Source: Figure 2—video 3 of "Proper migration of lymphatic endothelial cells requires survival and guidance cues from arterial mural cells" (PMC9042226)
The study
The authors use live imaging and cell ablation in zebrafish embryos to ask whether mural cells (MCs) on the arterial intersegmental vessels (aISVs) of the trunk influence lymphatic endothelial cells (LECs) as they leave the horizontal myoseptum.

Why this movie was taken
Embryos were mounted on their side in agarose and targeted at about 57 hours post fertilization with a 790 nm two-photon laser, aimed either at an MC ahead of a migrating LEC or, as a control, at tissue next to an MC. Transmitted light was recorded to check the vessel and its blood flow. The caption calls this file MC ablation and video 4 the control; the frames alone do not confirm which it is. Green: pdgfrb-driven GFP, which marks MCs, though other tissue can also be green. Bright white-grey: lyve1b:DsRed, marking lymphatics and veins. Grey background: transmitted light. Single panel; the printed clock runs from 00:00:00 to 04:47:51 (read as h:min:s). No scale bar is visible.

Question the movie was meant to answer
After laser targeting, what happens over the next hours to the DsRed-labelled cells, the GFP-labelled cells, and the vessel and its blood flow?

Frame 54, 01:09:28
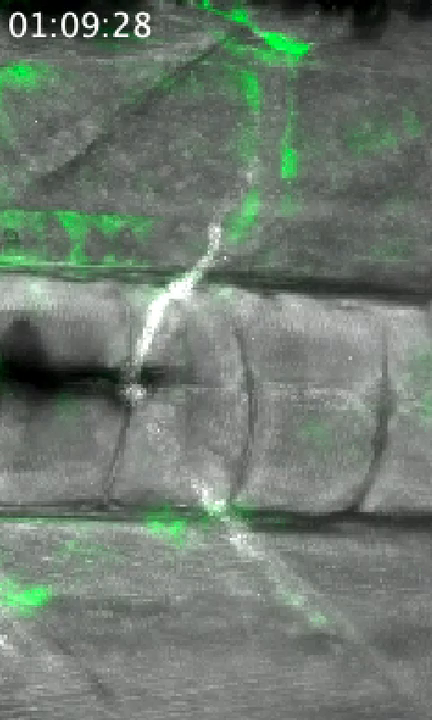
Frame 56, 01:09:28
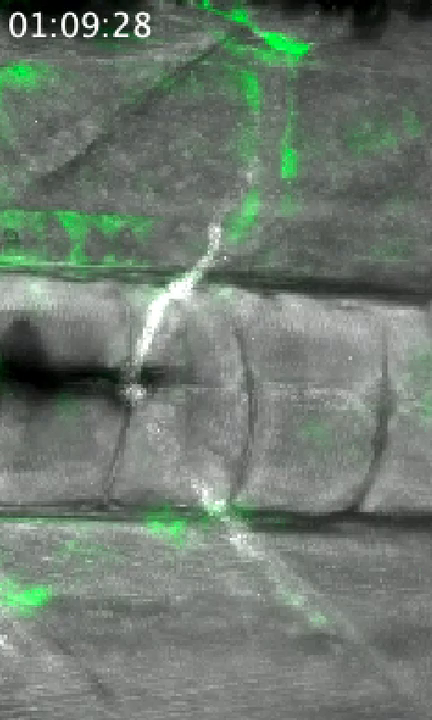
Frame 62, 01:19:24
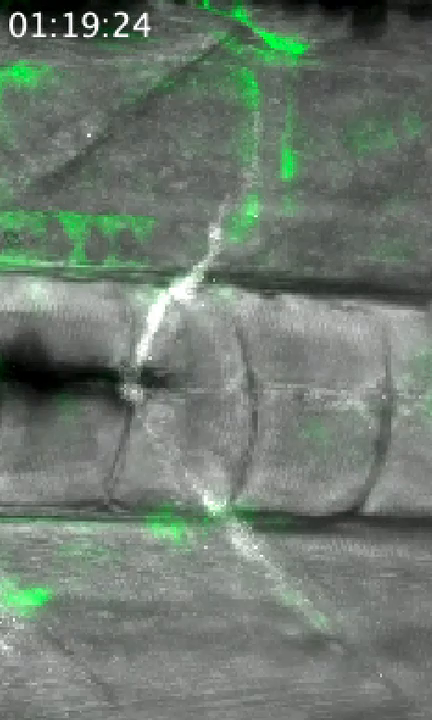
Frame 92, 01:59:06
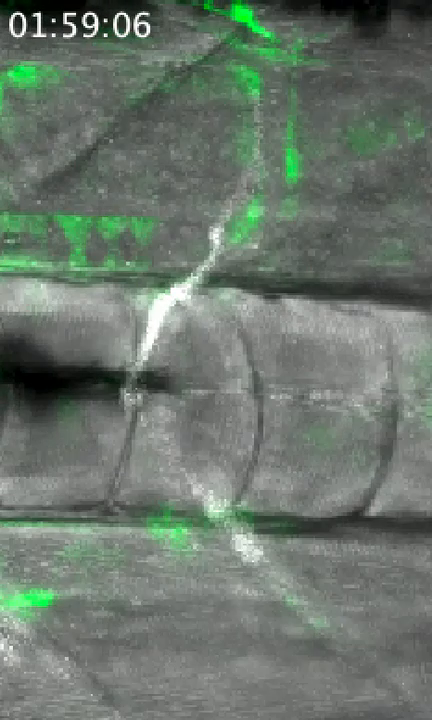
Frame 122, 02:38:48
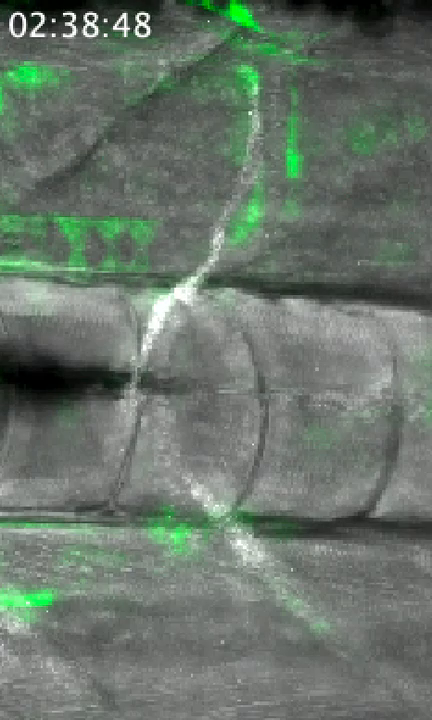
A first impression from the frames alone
The LEC's rear bead rounds up, then fades as the dorsal process fills. At the start the rear is a bright speckled cluster. Between about 01:00 and 01:50 it becomes a compact round bead. By 02:09 to 02:40 the bead dims and spreads, and by 03:18 only faint speckles remain. The dorsal process brightens over the same period. The notes call the rear anchored throughout, but this sequence could be slow rear release: a retracting tail bulb, a resorbed or shed remnant, or loss of a link to other LECs at the myoseptum. Pigment shading and focus are the main alternatives.

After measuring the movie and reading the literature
Vanishing lymphatic tail bead is not release
The bead at the back of one migrating lymphatic cell seems to round up and vanish, but a second published rendering of the same cell shows that its foot stays attached and bright, dimming by only about a quarter.

As a lymphatic endothelial sprout climbs from the horizontal myoseptum, does its rear let go? In this one cell a speckled cluster becomes a bead and fades while the dorsal process fills. That appearance is real: bead contrast was 37-48 grey levels early, 64 at frame 70, -15 by frame 100, -33 by frame 182 and +10 at the end, across 30 true time points. The loss is quick, and partly reversed.

Release is contradicted by a second rendering. Figure 2-video 1 is the same cell over the same hours, matched in space (r 0.86-0.90) and in time within a few time points. There the bead is a bright node joined to a strand along the myoseptum; it persists to the end and the neck above it never breaks. In two other recordings the foot also stays attached, so release was seen in 0 of 3.

Why it nearly vanishes here is inferred, because no z-stack is available. The leading cause is that this movie shows fewer or shallower planes. The myoseptum strand is barely visible and fades with the bead, and Figure 2-figure supplement 2 loses the bead by 3.64 h even without transmitted light, whereas Figure 2F keeps the node. Against simple defocus, the body stays bright and the ventral sprout brightens in the same file, so the effect must be local. Moving pigment probably sharpens the round outline.

Some dimming is probably real. The node falls to 0.77 of its starting signal and ends at 0.86, with saturation making this a lower bound. Bead and node share the slow trend, not the individual steps (rho 0.83-0.86, but r 0.02 for differences). Similar dips occur in 3 of 3 recordings. But the node and the nearby strand dim together until about 3 h, and one recording dips before dorsal filling. Transfer of foot material into the process is therefore untested and not favoured. Bleaching alone is excluded by the brightening ventral sprout.

The captions of videos 3 and 4 appear swapped: video 3 matches the control of video 1 and the figure panels, and video 4 the ablated site of video 2. Nothing about this bead should be attributed to mural cell loss.

The paper's own panels (PMC9042226) show the foot persisting; passages read do not discuss it. PMC8205915 describes an earlier detachment from arteries, not this. What remains new is small.

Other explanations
1. Rear release, retraction or shed remnant (about 3%): against, node, neck and strand persist in video 1. 2. Pigment and transmitted-light contrast as main cause (about 12%): for, pigment edges move beside the bead and probably help make the outline look round; against, the bead also goes without transmitted light. 3. Real dimming alone (about 20%): for, foot dips in 3 of 3 recordings and tracks bead contrast slowly; against, loss of nearly all contrast here versus 23% in video 1, though saturation hides some of the latter. 4. Bleaching as sole cause (under 1%): ventral sprout rises. 5. Foot material moving into the process: not testable. Against a foot-specific transfer, node and the neighbouring strand fall together until about 3 h (node/strand 0.96-1.05) and diverge only later (1.11-1.26); the process gain (about 720) exceeds losses in node and body; in fig1-video6 the dip (950 to 594, back to 834) comes during lateral elongation, before dorsal filling, and signal falls again to 658.

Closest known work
PMC9042226 (opened): nearest, the same cell; its own panels show the foot still present, without comment in passages read. PMC8205915 (opened at passages): secondary sprouts attach to an arterial vessel, then detach and move to the myoseptum; earlier step, different site. PMC7904002 (opened at passages): parachordal cell number and connections; nothing matching seen. PMC10281526 (not opened, search result only): Polydom promotes LEC migration. Six searches (33 and the lymphatic network one in 24's batch are all that were run) returned no report of foot dimming and refilling. What is left as new is small: that dip and recovery in 3 feet, cause untested.

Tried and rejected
A bead box placed too low was replaced after mapping onto the video 1 node. A fig1-video5 node box was off target, then re-centred. Automatic process measurement in the main file was weak because transmitted light is added; video 1 is used. Step-to-step coupling of bead and node was tested and absent (r 0.02). Node-specific thinning was tested against the adjoining strand and did not stand out before about 3 h. Whole-image defocus was tested and rejected. Rear release was tested by following node and neck in video 1 and rejected.

